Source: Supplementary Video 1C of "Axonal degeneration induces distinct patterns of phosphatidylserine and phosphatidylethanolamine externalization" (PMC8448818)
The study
The authors culture purified retinal ganglion cells from postnatal (P2-P7) Sprague Dawley rats, raise their intracellular calcium with calcium ionophores as a model of neuronal injury, and use fluorescent probes to follow two phospholipids, phosphatidylserine (PS) and phosphatidylethanolamine (PE), on the outer face of the plasma membrane.

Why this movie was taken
It is one channel of an example time-lapse of a single cell; companion videos show the same cell in DIC (1A) and with the PE probe duramycin-GFP (1B). Here a single panel shows the Cy5 channel in red: annexin A5 (Alexa Fluor 647), which binds PS exposed on the cell surface. The printed clock runs from -20 to 100 min relative to addition of 12 µM ionomycin, in 7 frames (about 20 min apart if evenly spaced). There is no scale bar, and no cell part is labelled in the frames.

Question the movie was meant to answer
Where on the cell is annexin A5 signal found before and after ionomycin, and does its level, distribution or shape change over time?

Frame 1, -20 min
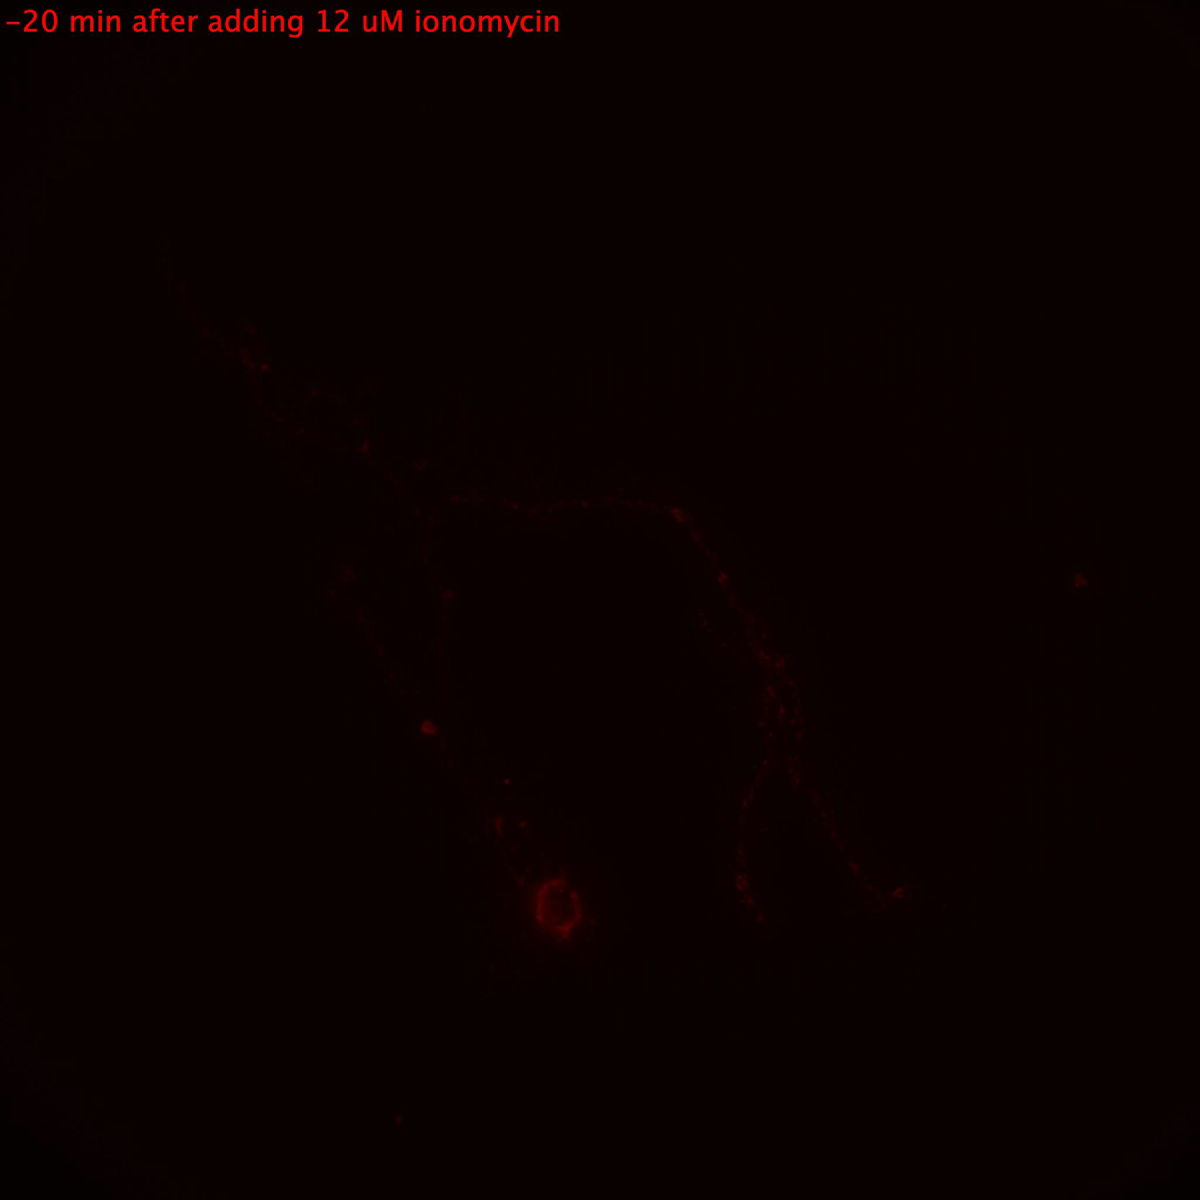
A single retinal ganglion cell lies here with a rounded soma and long, branching neurites, and it is keeping most of its phosphatidylserine (PS) hidden. In healthy neurons, ATP-driven flippases hold PS on the cytoplasmic face of the plasma membrane. High calcium can inhibit flippases and activate scramblases such as TMEM16F, which let lipids cross in both directions, and exposed PS can mark a cell or neurite for phagocytes. Ionomycin will carry calcium into the cytosol, testing whether that asymmetry collapses and where. Annexin A5 does not cross an intact membrane, so it reports PS on the outer face, though it would also reach inner PS if the membrane ruptured.

Twenty minutes before the drug, annexin A5 labelling is weak but not absent. The soma carries a thin rim with a darker interior in the unbrightened frame, as expected for surface binding with the membrane still closed; its solid look after brightening is saturation. The neurites bind annexin in beads and small clusters, densest along the long arching process and its two terminal branches. These spots are probably local PS exposure, from mild stress after purification or from remodelling, but adherent vesicles or debris could look the same. Which process is the axon cannot be told from this channel.

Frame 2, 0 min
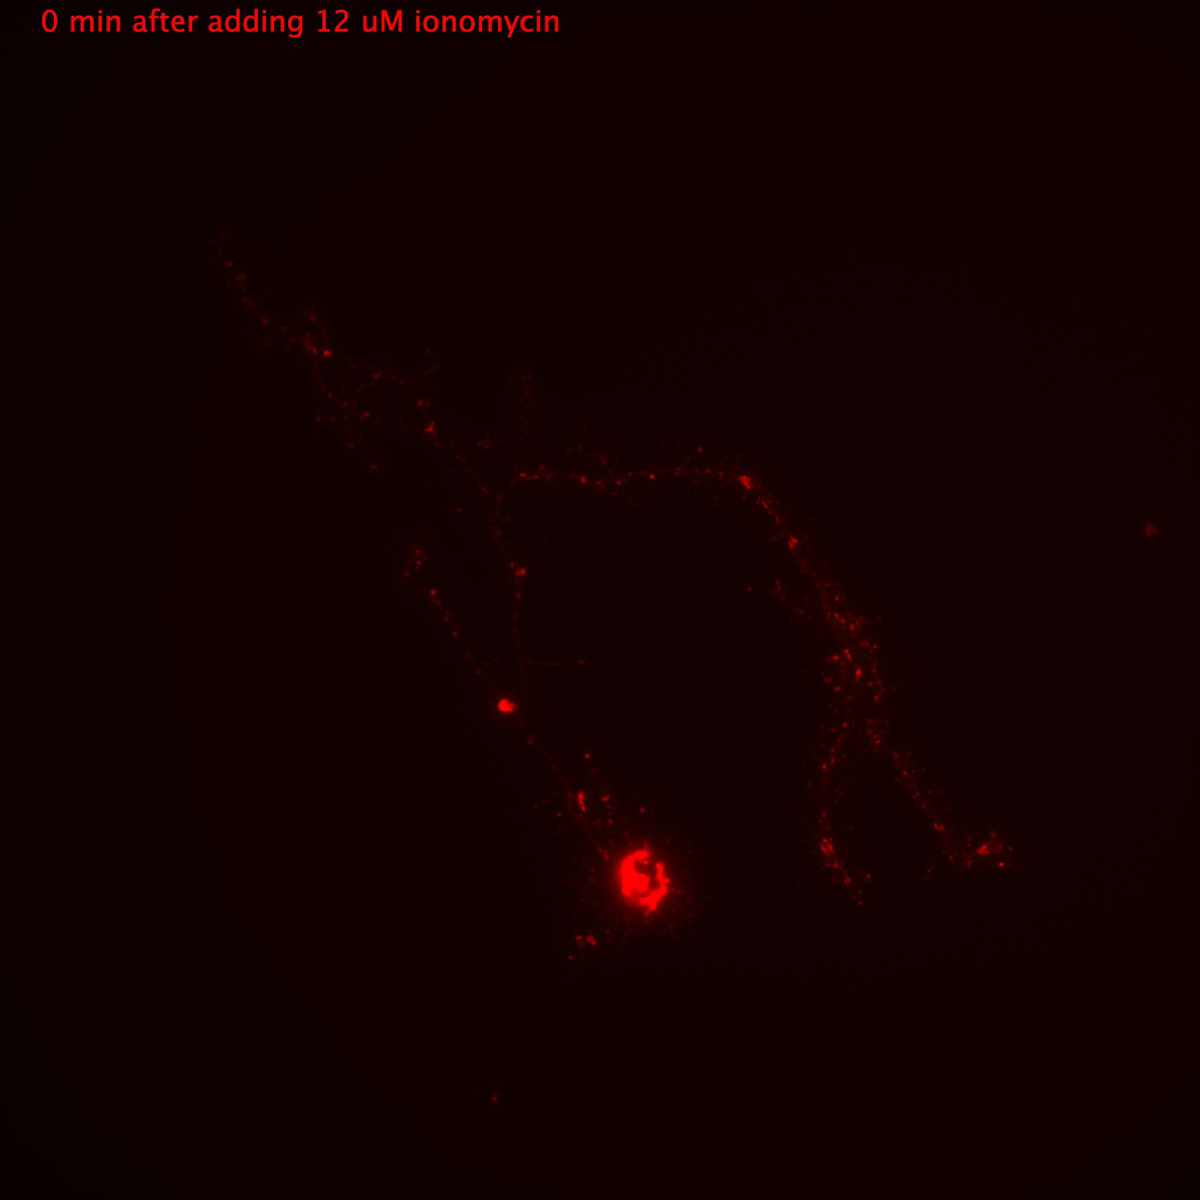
The neuron now exposes far more PS, most strongly at the soma. Annexin has turned the soma's thin rim into a thick, broken, saturated band with dark patches left inside, which fits patches or folds of outer membrane better than probe flooding a ruptured cell. A swelling at the fork of the process near the soma has brightened strongly too. Along the neurites more puncta have appeared, many of them just beside the shafts, perhaps on fine side processes or shed vesicles, while the shafts between stay dim. The arbor keeps its layout, so PS exposure has risen without visible neurite loss.

The empty background and isolated particles away from the cell have all brightened about twofold, so a change in free probe or exposure accounts for part of the rise. The soma gained more than fivefold even with saturation, and the arching process at least threefold, so the cell's own binding has risen as well.

The cell has also begun to change shape: in the companion DIC view of the same neuron, the growth cones at the terminal branches, spread at -20 min, are already rounding and the neurites look lumpier. If this frame followed addition, rapid calcium-activated scrambling is plausible; if it preceded it, gradual annexin binding or handling stress must explain the rise. The clock cannot separate these, but this frame is not a clean baseline.

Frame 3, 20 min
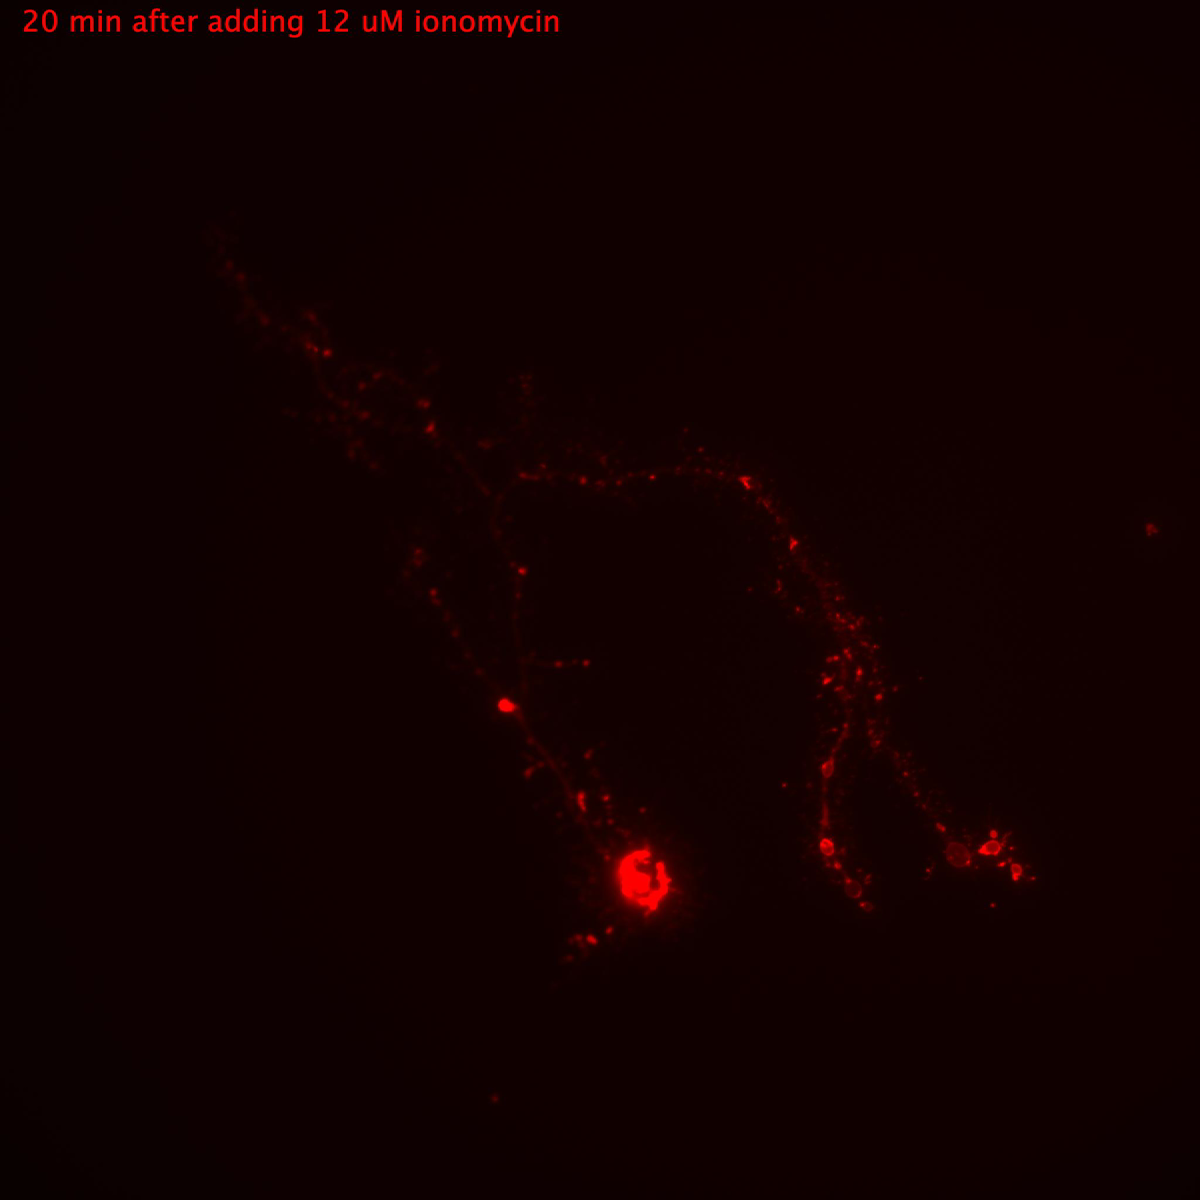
The neuron's far neurite ends are now swelling into blebs while exposing PS. Along both terminal branches of the arching process, annexin A5 outlines rounded bodies with bright rims and dimmer centres, including a large faint one near a tip. Two sites already showed small, faint rings at 0 min, and the companion DIC view shows that the largest bodies are the rounding growth cones themselves, so the swelling began there before its rims were labelled. The rims fit labelled outer membrane around a space that annexin has not filled, arguing against widespread rupture.

Calcium entry probably drives this: calpain can cut the spectrin skeleton and calcium destabilises microtubules, so membrane lifts off and fills with fluid. The swelling is wider than annexin reveals. In DIC the neurites are beading through much of the arch, and bodies at its bend, on its descending arm and at the tip of a side branch are enlarging with little or no annexin rim. Shape is therefore failing ahead of strong PS exposure at these sites.

The shaft near the soma and a short side branch also bind more annexin, so PS exposure is spreading beyond isolated spots. The upper-arbor puncta look blurred, so slight defocus may account for their apparent enlargement. The soma is saturated and hides much of any further rise, and the arbor remains connected.

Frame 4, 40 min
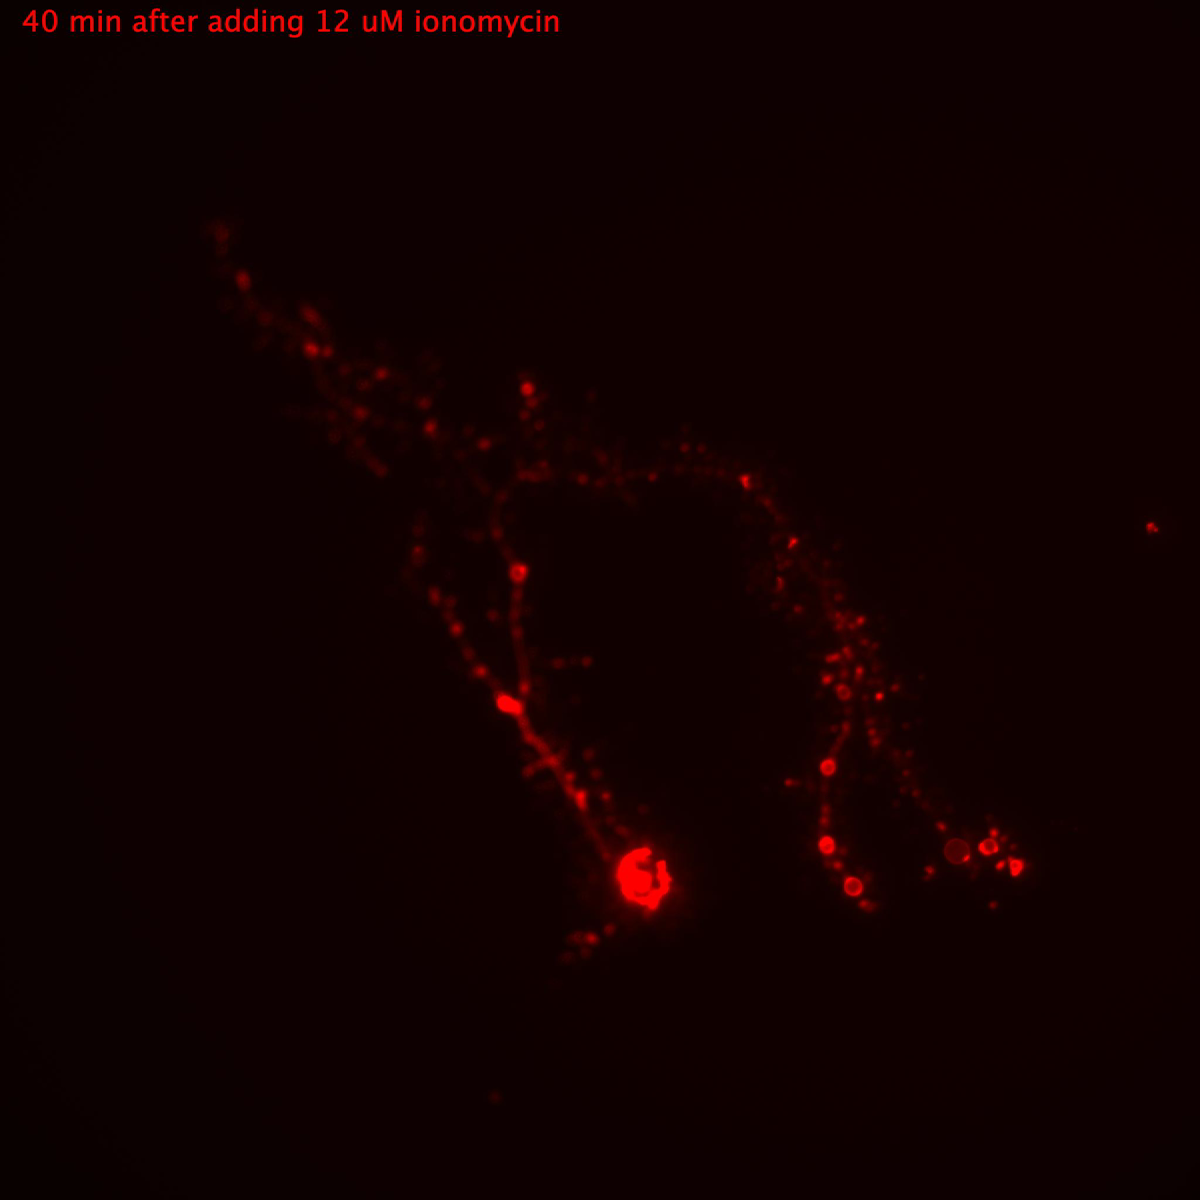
The neuron is now exposing PS along whole stretches of membrane near the soma. The process from the soma to its fork has turned from a dim, spotted line into a nearly continuous annexin-positive shaft, about four times brighter in its middle, and both branches just beyond the fork carry brighter beads. Sustained calcium probably keeps scramblase active and flippases inhibited here. Slow annexin binding also contributes, since a particle lying away from the cell has brightened too. The middle of the arch has gained little, so exposure differs along one process.

Annexin now outlines a bead on the arching process beyond the fork as a ring. At the terminal branches, irregular bodies have rounded into circles, as expected if membrane detached from its skeleton is inflated by fluid. Rims still outshine centres in several, so these blebs probably remain closed to annexin.

Swelling has run well ahead of strong labelling. The companion DIC view shows round blebs already formed at the bend of the arch, on its descending arm and at the tip of a side branch, where annexin gives only spots or a faint smear. Membrane can evidently lift and inflate here before much PS is available to annexin.

Softer focus across the field broadens beads and could hide thin rims, but it cannot explain brighter shafts. The soma remains saturated, and the arbor keeps its layout.

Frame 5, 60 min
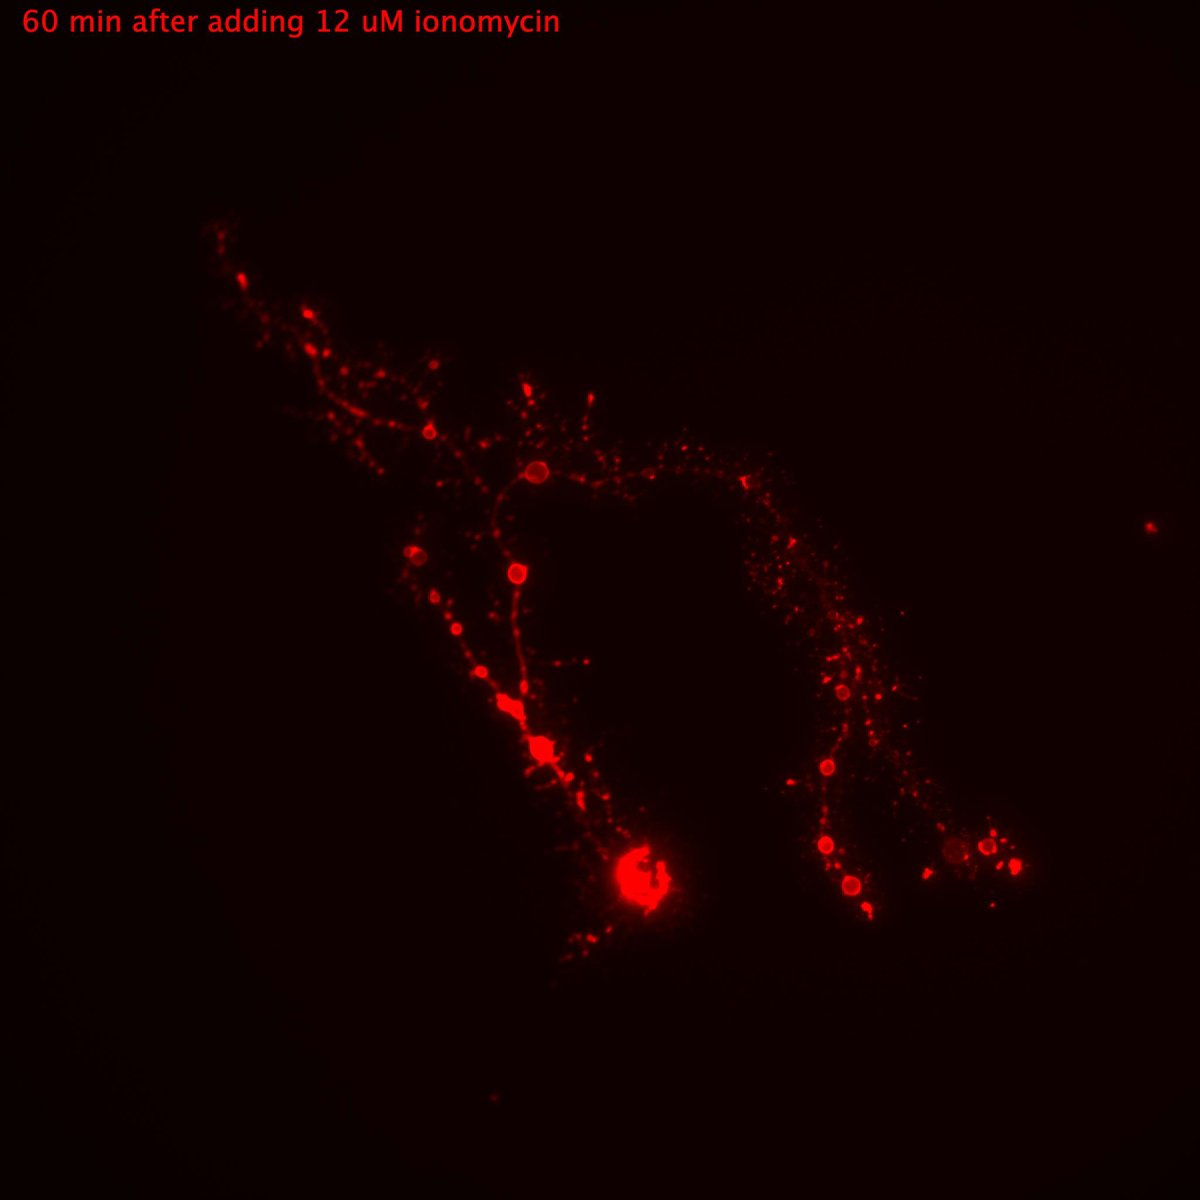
The neuron now swells close to its soma, and blebs farther out that had little label are beginning to expose PS. A saturated body has appeared on the shaft between soma and fork; the companion DIC view shows a thin neurite there at 40 min and a pale bleb now, so this swelling is new. In the same view the soma has pushed out a clear, fluid-looking bulge on one side, which the saturated annexin signal does not show. Focal swelling along a connected neurite suggests that calcium-damaged cytoskeleton gives way at weak points, where fluid and membrane collect.

At the bend of the arch annexin now draws a complete rim where there was only a faint smear at 40 min. That bleb was already round in DIC by then, so the main change is PS exposure on a formed bleb, though softer focus at 40 min may have hidden an early rim. The paired body ending the other branch has likewise gained label after rounding. On the descending arm, a large bleb seen in DIC still has almost no annexin rim.

PS exposure continues to rise on the shafts beyond the fork, but the segment nearest the soma looks dimmer. Its neurite is intact in DIC, so a focus shift is the likely reason. The large terminal bleb has lost its crisp annexin rim but stays round in DIC, so it has not collapsed.

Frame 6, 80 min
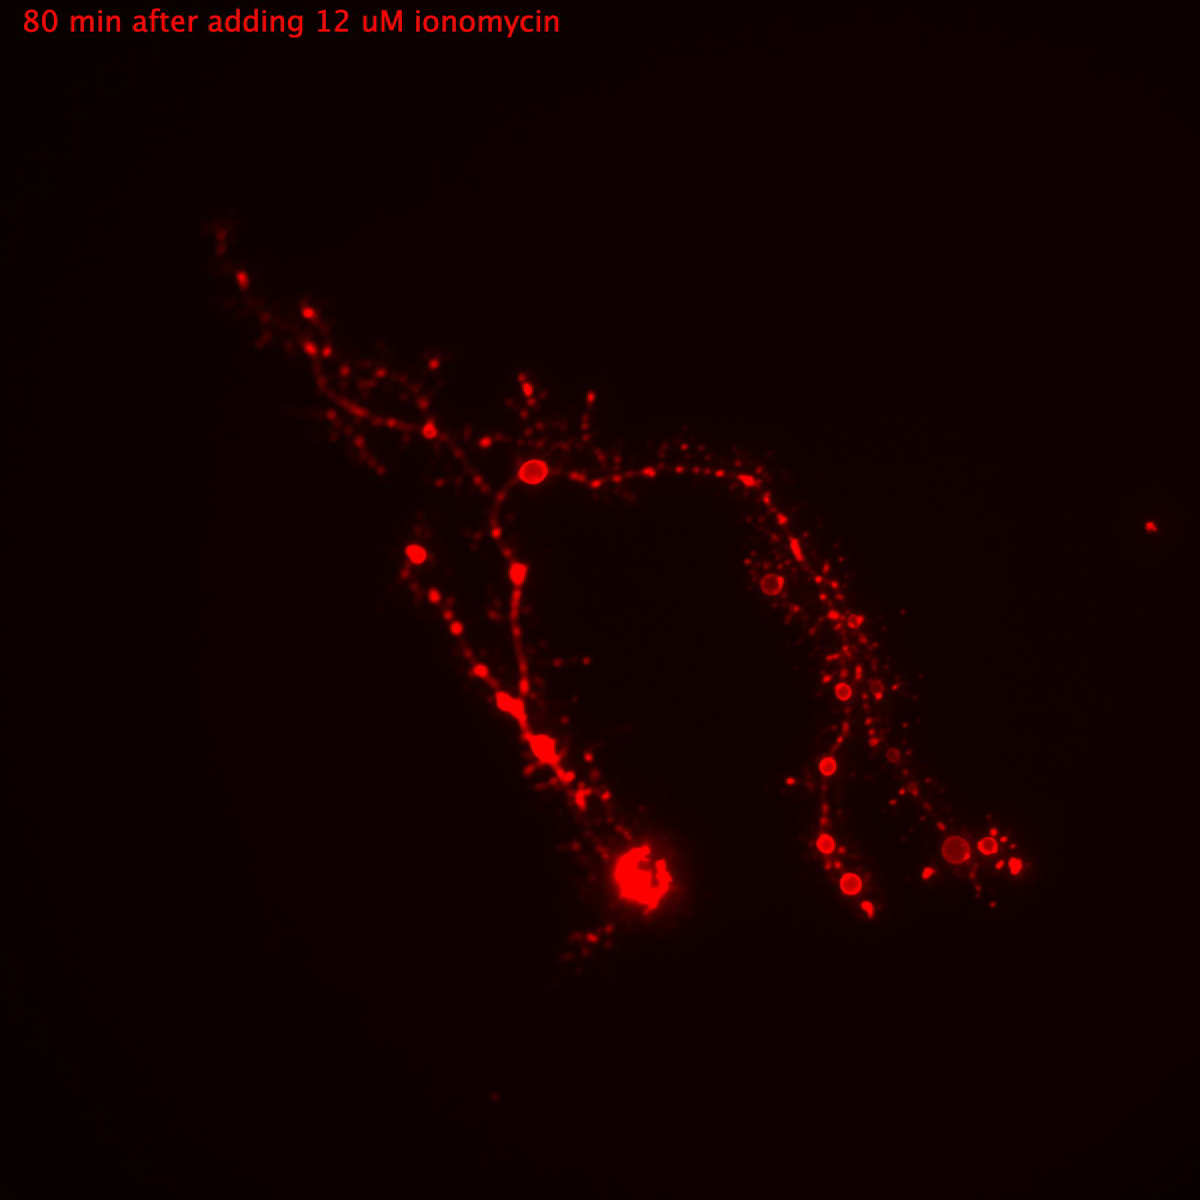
Some of the neuron's blebs are now collapsing, while the middle of the arch, which had lagged, exposes PS strongly. On the descending arm, the large round bleb that DIC showed at 60 min with almost no annexin rim has become a narrow, saturated spindle. The ringed bleb between fork and bend has likewise narrowed to a solid, tapered body. Labelling that rises so sharply as a bleb collapses would fit rupture, which lets annexin reach inner-leaflet PS, or deflation together with new PS exposure; annexin alone cannot decide.

Annexin also marks a nearly continuous string of bright beads from the bleb at the bend to the descending arm. Its signal there more than doubled, while the PE probe in the companion recording, which already outlined this stretch, rose only about one and a half times. Focus may therefore contribute, but PS labelling itself has increased. Local differences in calcium load, scramblase activity or ATP supply to flippases could explain the delay.

Other blebs are still inflated and gaining label. A thin rim now surrounds the swollen tip of the side branch beside the descending arm; DIC showed this body round by 40 min, so its PS exposure, not its swelling, is what is new. Fainter rings on the outer terminal branch also mark bodies that had rounded earlier. The bleb at the bend is larger and brighter, and the large terminal bleb has regained a crisp rim.

